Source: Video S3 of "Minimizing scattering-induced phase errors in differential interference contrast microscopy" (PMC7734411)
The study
The authors add a quarter-wave plate to a differential interference contrast (DIC) microscope with a polarization camera, to measure the optical phase of living, light-scattering samples in real time without dyes.

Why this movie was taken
It is a demonstration on a living, recently hatched whole medaka fish (about 4 mm long), seen in a horizontal section. No genotype, treatment or fluorescent marker is given; grey levels come from label-free DIC phase imaging. The fish was too large for one field (about 300 µm), so fields were filmed one after another at 17 Hz and stitched together. Neighbouring tiles were therefore recorded at different times and are not synchronised. The large mosaic shows the rear body and tail; the small inset at lower left shows the whole fish, with a red box around the enlarged region. Sampling is given as 0.75 µm/pixel; scale bar 200 µm. No clock is printed, and playback speed is not stated.

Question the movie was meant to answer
What movement can be seen inside the rear body and tail of the living fish, and where?

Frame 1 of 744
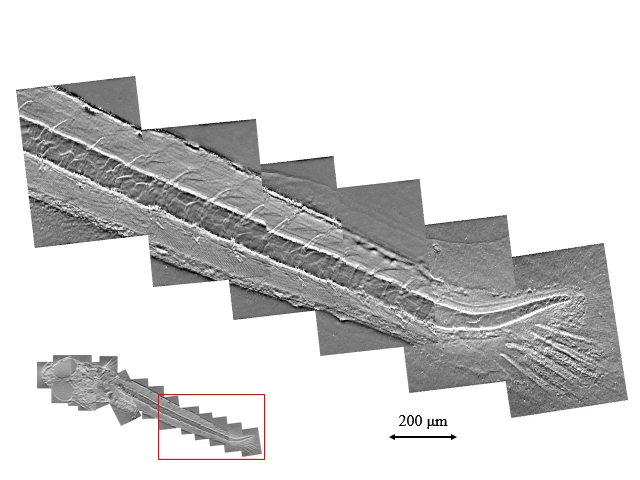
The rear body of this hatchling medaka is a swimming engine built around the notochord, a rod of large, fluid-filled vacuolated cells pressed against a stiff sheath. Their turgor resists shortening, so when muscle on one flank contracts the body bends instead of compressing. Here the cells' thin walls form arcs and polygons between the two strong sheath borders. Segmental muscle blocks flank the rod, separated by oblique connective-tissue septa that pass force to the axis; the lengthwise streaks in the flanks are probably muscle fibres, since sarcomeres of about 2 µm are too small for this mosaic. Skin bounds the muscle. At the tail the notochord tip turns dorsally and the young fin rays fan out ventrally, as in the normal upturned teleost tail. The head in the small overview shows both eyes, so the body is probably twisted, with the tail and perhaps the trunk seen from the side.

In other fish larvae, the heart drives blood out along the caudal artery, through small vessels between segments, and back by the caudal vein. The movie asks where such movement shows without dyes; blood cells would be natural tracers. Contrast comes from optical phase gradients. The body lies extended and its structures are sharp, consistent with resting muscle, but one frame cannot show flow, and no vessel is yet certain.

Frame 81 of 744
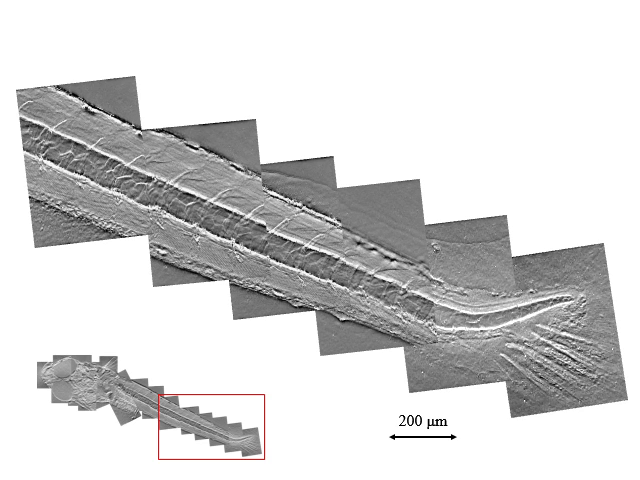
Blood is circulating through the rear body while the trunk muscle rests. Along the ventral edge of the trunk, grains stream steadily toward the head at roughly 240 µm per second, taking each distinct image, held for three movie frames, as one camera exposure at 17 Hz. This is the behaviour expected of blood cells in the caudal vein. Local change also marks a fixed network: a strip along the ventral notochord border, thin vessels crossing both flanks between muscle blocks, a vessel near the dorsal edge, and loops along the fin rays. The muscle between them barely changes, so this is not general flicker. The pattern of a ventral vein and a dorsal connecting vessel also means that the trunk is seen from the side.

The septa, notochord sheath and vacuolated cell walls keep their places, so no contraction bends the trunk. At the very end the tail tip jerks: the notochord tip and the dorsal skin shift about 9 µm tailward within one camera interval, while the rays hardly move. A muscle twitch or a knock to the fish could do this.

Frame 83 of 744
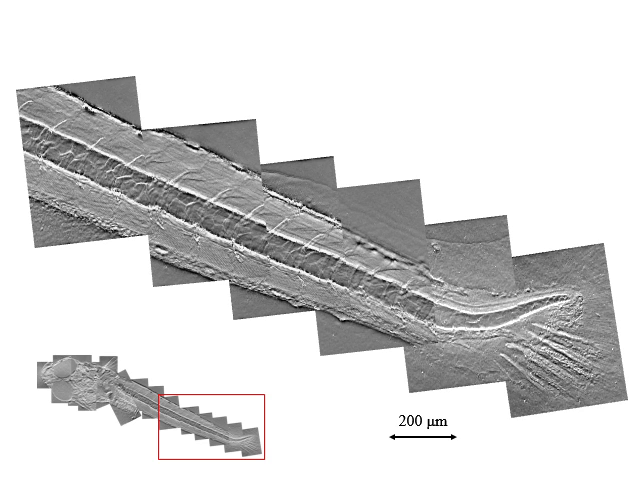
The tail tip snaps back in the opposite direction. Within about one camera interval, roughly 60 ms, the notochord tip and dorsal skin swing about 12 µm headward, past their resting position, and the tissue along the fin rays is carried about 9 µm the same way. The movement therefore passes through the whole tip, and the rays follow the notochord instead of moving exactly with it, as expected if the thin fin bends or twists on its base. Cells and ray edges look different partly because the fin moves and tilts through the plane of focus.

A jerk this quick fits a brief twitch of tail muscle pulling on a flexible fin, but the muscle that might pull lies outside this field, and a knock to the fish could look similar. The trunk's septa, sheath and vacuolated cell walls hold their places. That does not show the trunk stayed still during the jerk, because its fields were filmed at other times.

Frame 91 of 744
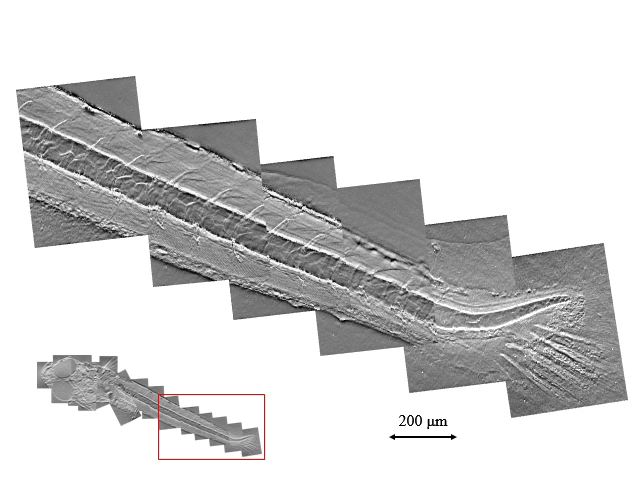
The tail tip recoils toward rest after its jerk. The rays, displaced about 9 µm headward at the start, come back to within about 3 µm, and the notochord tip returns to its place, over two or three camera images, or less than 0.2 s. A fast displacement followed by a slower return suggests passive recoil: the elastic rays, skin and turgid notochord tip probably restore the fin after the force has gone. The pebbled tissue between the rays becomes sharp again as the fin slows and settles at a slightly different depth. The rays do not swing again, so this is a single jerk and not rhythmic fin beating.

In the hind trunk, blood cells keep streaming headward along the ventral vein. The septa, notochord sheath and vacuolated cell walls there stay in place. These trunk fields were filmed at other times, so they cannot show whether the jerk disturbed flow.

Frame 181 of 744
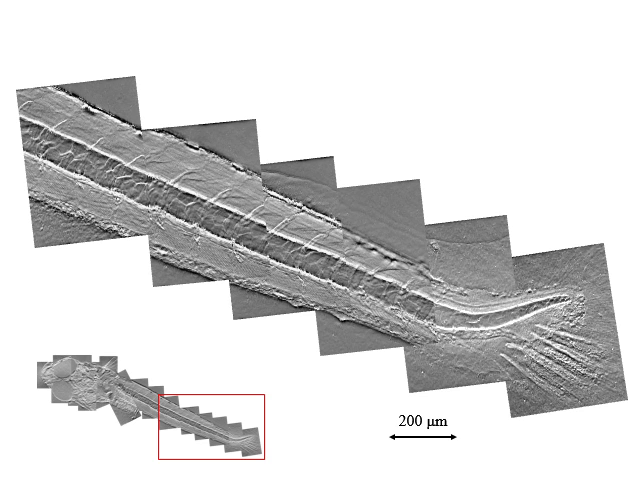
Blood cells now run in clear loops through the settled tail fin. Along the fin rays, streams of grains travel out toward the fin edge in the ventral limb of each loop, turn near its end, and come back toward the body in the dorsal limb. In the two lower loops the outward stream moves at roughly 90 µm per second and the return at about 50 to 60 µm per second; the uppermost traced loop is several times slower. Outflow and return side by side fit a small artery feeding a vein within the growing fin, where each loop can exchange oxygen and waste with the cells that build the rays. Much of the pebbled texture along the rays is therefore moving blood cells and not a still packing of ray-forming cells.

The vein along the ventral edge of the trunk continues to carry cells headward. The septa, notochord sheath and arcs of vacuolated cell walls keep their positions, so no sustained contraction bends the axis.

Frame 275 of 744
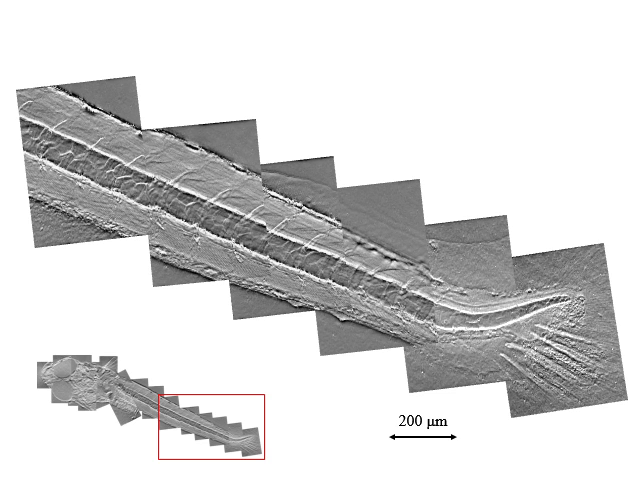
Blood crosses the trunk through segmental vessels that carry it in opposite directions. In the dorsal flank of the front trunk, cells in one such vessel run down from the dorsal edge toward the notochord, while those in the next vessel tailward run up toward the dorsal edge. The vessel along the dorsal edge joins them: on both sides of the downward-flowing segmental vessel its cells run toward it. The upward vessel is thus behaving as an artery and the downward one as a vein. In zebrafish, arterial and venous intersegmental vessels form in roughly equal numbers and join through a dorsal longitudinal vessel (PMC6737902); medaka here uses the same plan. This lets each muscle block receive and return blood locally.

These cells move at roughly 50 to 140 µm per second, slower than in the ventral vein. The fin loops and ventral vein keep their directions. The septa, notochord sheath and vacuolated cell walls stay in place, so the muscle shows no sustained contraction.

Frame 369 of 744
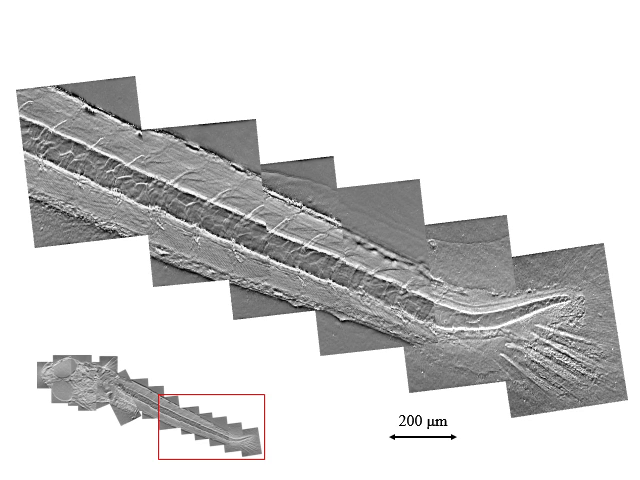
Blood supply is present on both sides of the notochord. Thin changing tracks cross the dorsal flank close to the smooth septal lines, and matching tracks cross the ventral flank from the notochord border to the ventral vein. In both flanks the tracks change several times more than the muscle beside them, so the difference in still texture is not a one-sided supply. The bright beads near the ventral notochord border lie at or beside the starts of these ventral vessels. Some may be septal cells or vessel walls, but the changes along the tracks are best explained by passing blood cells. In the ventral vessels the cells are too fast, or the stretch too short, for a reliable direction.

The ventral vein continues to flow headward, and the fin loops keep their outward and returning limbs. The turgid notochord keeps its shape and the septa hold their positions, so the body is supplied with blood while its swimming muscle rests.

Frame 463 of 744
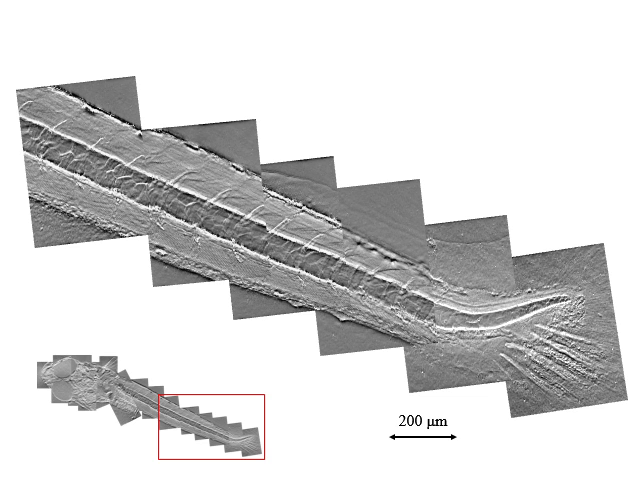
The heart's rhythm probably reaches the rear body through the flow itself. In the front trunk, blood cells in the ventral vein move headward throughout, but their speed swells and falls between roughly 170 and 280 µm per second, about three times in this interval of about 1.8 s. A similar, weaker rhythm of about 1.6 to 1.7 per second is present in the separately filmed tail-base stream. A steady repeat in two fields fits heartbeat-driven flow that is damped but not abolished by the small vessels between artery and vein. The heart lies outside these fields, so the link is inferred.

The pulse does not visibly displace the notochord or muscle, as small vessels need not push such stiff tissue. One mid-trunk field restarts its recording during this interval, so a small jump there is not biology. The fin loops continue outward and back. Septa and vacuolated cell walls hold their places, so the muscle shows no sustained contraction.

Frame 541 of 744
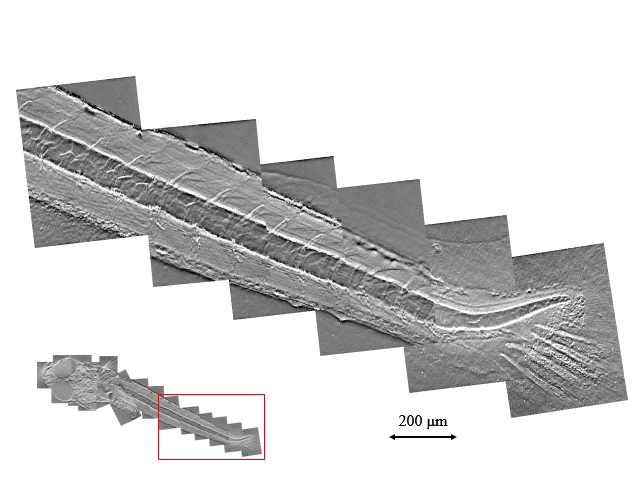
The trunk's main vessels both lie within view. The ventral vein runs along the ventral body edge and carries cells headward in a broad stream. A second strip follows the ventral sheath of the notochord, where the caudal artery is expected in fish. Its texture changes far more than the inside of the notochord, but no consistent direction appears. Arterial cells may move farther between images than the distance separating them, which would hide their direction, and some change at this sharp sheath border could be slight vibration. The artery is therefore identified by place, not by measured flow.

At the tail base, cells beneath the notochord stream headward toward the trunk, so part of the blood returning from the fin is visible there. This field restarts its recording at the end of the interval, so its last change is a replay. The fin loops keep their directions. Septa and vacuolated cell walls hold their places, and the swimming muscle shows no sustained contraction.

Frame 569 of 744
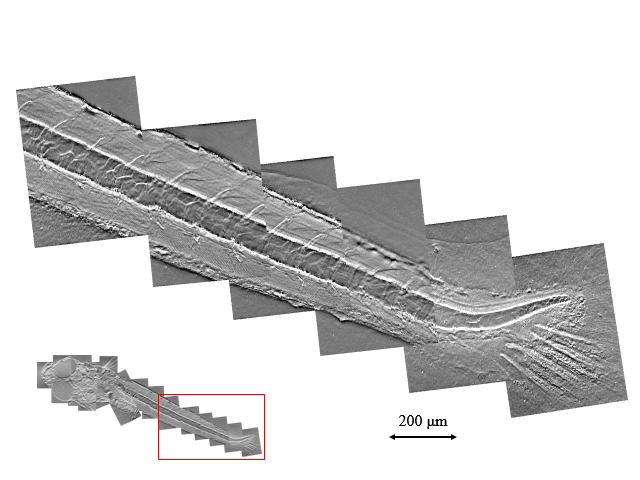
Blood returns from the tail through a clear stream just ventral to the notochord. At the tail base, where the notochord begins to turn up, grains move headward at roughly 150 µm per second. The beads along this border are therefore passing blood cells, and their changing appearance needs no change in the sheath, which keeps its position. Farther forward, the ventral vein carries cells faster, at about 240 µm per second or more. The gain could come from blood added by segmental veins or from a change in vessel width, and neither has been measured.

The fin loops still carry cells out in their ventral limbs and back in their dorsal limbs. Septa and vacuolated cell walls hold their places, so no sustained contraction loads the axis. A tiny shift in one front-trunk field at the end is a restart of its recording and not a muscle twitch.

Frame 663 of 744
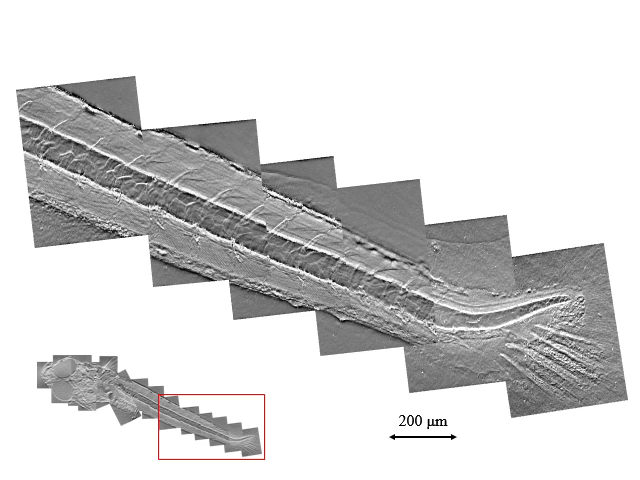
Circulation continues without a visible change of route. Blood cells stream headward beneath the notochord at the tail base and along the ventral trunk vein, and in the fin loops they still run outward in the ventral limbs and back in the dorsal ones. In the dorsal flank, neighbouring segmental vessels keep their opposite directions. The persistence of these directions over the recording suggests stable pressure differences between artery and vein, without reversals or stalled vessels in the traced segments.

The pebbled bands along the rays change because cells move through them, while the rays keep their fan. Their slightly crisper look probably reflects a small, slow focus change, since it does not alter the paths of flow. The septa, notochord sheath and vacuolated cell walls hold their places, so the swimming muscle shows no sustained contraction. A hind-trunk field restarts its recording early in the interval, so a small jump there has no biological meaning.

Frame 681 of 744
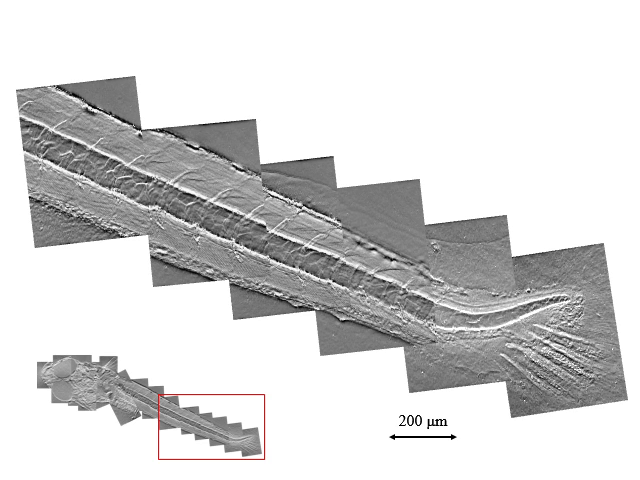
The tail jerks a second time. After a quiet start the rays twitch slightly headward, the notochord tip and dorsal skin then shift about 3 µm tailward, and by the end the rays have been pulled about 6 µm headward and the notochord tip about 3 µm. All this takes only a few camera images, roughly 0.2 s. The sequence resembles the first jerk but is smaller, and the images are different, so it is a new event and not a replay of the first. Cells and ray edges change clarity because the thin fin moves and tilts through focus.

A brief twitch of tail muscle would explain a repeated jerk in a living fish, but a knock cannot be excluded, because the neighbouring trunk fields were not filmed at the same moment. The trunk's septa, sheath and vacuolated cell walls hold their places in their own recordings, and blood keeps flowing headward in the ventral vein.

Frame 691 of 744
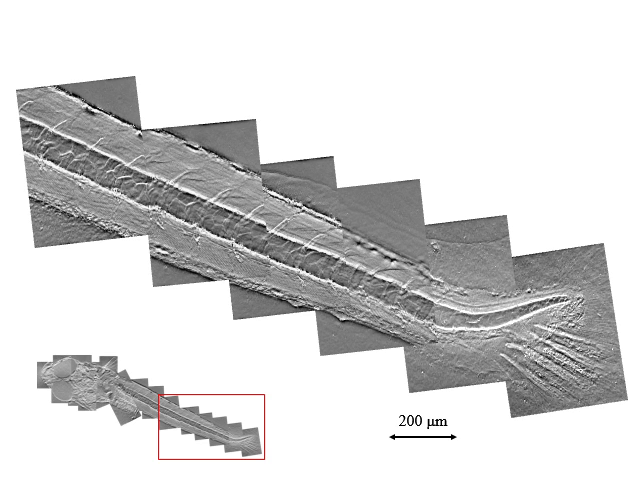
The tail tip recoils from its second jerk. The rays, about 6 µm headward of rest at the start, return to about 3 µm, and the notochord tip regains its place over two or three camera images. As after the first jerk, the return is slower than the displacement and does not overshoot into another swing. This fits passive recoil of a flexible fin, with elastic rays and turgid notochord restoring its shape. Fine edges along the lower rays become clearer as the fin settles at a slightly different depth; no tissue could build new ray matrix in this time.

The jerk and tilt spoil the tracing of single cells in the fin loops here, so a brief effect on fin flow is neither shown nor excluded. In the separately filmed tail base and trunk, blood continues headward. Septa, notochord sheath and vacuolated cell walls hold their places.

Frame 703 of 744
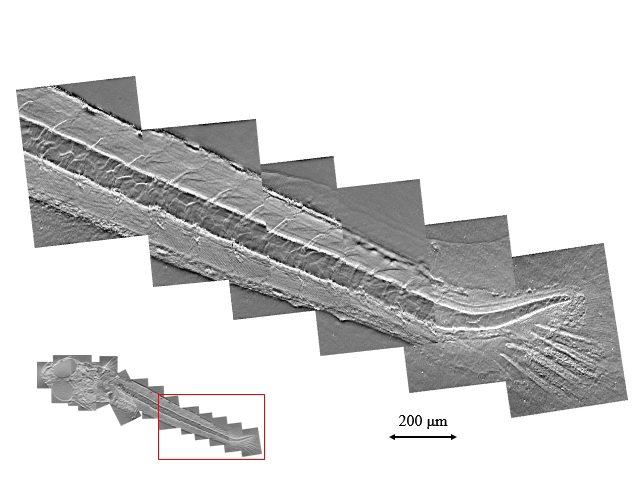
The tail's apparent sudden recovery is not a biological event. Early in this interval the fin is still settling after its second jerk, with the rays about 3 µm from rest. Then the tail field restarts its recording, and the rays and notochord appear in nearly their opening positions. The crisper cells between the rays therefore show an earlier moment, not healing, cell rearrangement or a further twitch, and the true end of the recoil was not recorded.

Blood flow is unaffected by this splice in fields filmed separately. Cells still stream headward beneath the notochord at the tail base and in the hind-trunk vein. The interval contains only about four distinct images, too few to follow the slower segmental vessels. In the trunk, the notochord sheath, vacuolated cell walls and septa keep their positions, so no sustained contraction loads the axis.

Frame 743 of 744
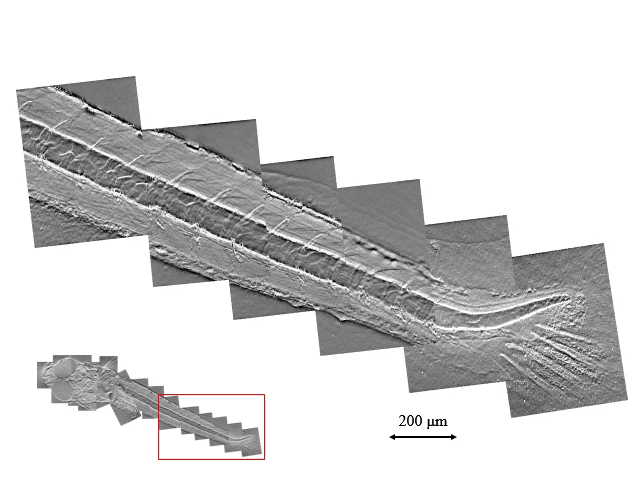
The rear body ends the movie with its circulation running and its trunk muscle at rest. Blood cells still stream headward in the ventral vein and beneath the notochord at the tail base. In the fin, cells run outward in the ventral limb and back in the dorsal limb of the traced loops, but most of this stretch repeats the opening images and so is not independent evidence. Only the front-trunk field plays without repetition, and there the vein keeps its headward flow to the end.

The sheath borders, the arcs of the vacuolated cell walls and the septa hold their places, so the trunk shows no bend in these images. A twitch shorter than one camera interval of about 60 ms could still escape notice. The fin rays keep their fan, with no further jerk. The lasting movement in this fish is therefore blood flow, in a vein, segmental vessels and fin loops whose directions can be followed; the artery's direction remains unresolved.

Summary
The rear body of this medaka hatchling is supplied by a working circulation while its swimming muscle rests. Blood cells stream headward in the vein along the ventral body edge, at roughly 240 µm per second or more, and beneath the notochord at the tail base, at about 150 µm per second. Segmental vessels cross both flanks and join a vessel near the dorsal edge, and loops run along the fin rays. Turgid vacuolated cells in a stiff sheath keep the notochord straight, and the sheath, cell walls and septa hold their places throughout.

The tail tip jerks twice, at frames 79–91 and 673–695, moving by up to about 12 µm and recoiling within a fraction of a second. Each distinct image is held for three movie frames, so the movie spans about 248 images, or 15 s if they were taken at 17 Hz; all speeds rest on this. Most fields restart their recordings late in the movie: mid-trunk near frame 398, tail base near 540, other trunk fields near 568 and 574, and the tail fin near 696.

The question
The movie shows two kinds of movement. The first is blood flow. It is headward in the ventral vein and tail base throughout, and outward in the ventral limb and back in the dorsal limb of the traced fin loops (clear from frame 91). In the front trunk, neighbouring dorsal segmental vessels run in opposite directions, one toward and one away from the dorsal edge, as venous and arterial vessels would. A strip along the ventral notochord border is probably the caudal artery, but its direction is not resolved.

The second is the pair of tail jerks. Sustained bending of the trunk is absent. Unsynchronised fields prevent timing the jerks or flow in one region against another.

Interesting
First, vein speed in the front trunk swells and falls about 1.6 times per second, with a similar weaker rhythm at the tail base. This is probably the heartbeat surviving passage through the small vessels. I am moderately confident. Filming heart and vein together would test it.

Second, the tail jerks resemble each other, fast displacement and then slower recoil. A muscle twitch is likely, but a knock to the fish or stage is possible. Filming tail muscle and fin in one field, with and without anaesthetic, would separate these.

Third, vacuolated cells form broad arcs in the trunk, but the upturned tip contains smaller cells. These may be less vacuolated, perhaps still maturing. The size difference is fairly clear; its cause is a guess. Membrane labelling and serial imaging of the tip would show whether they enlarge.

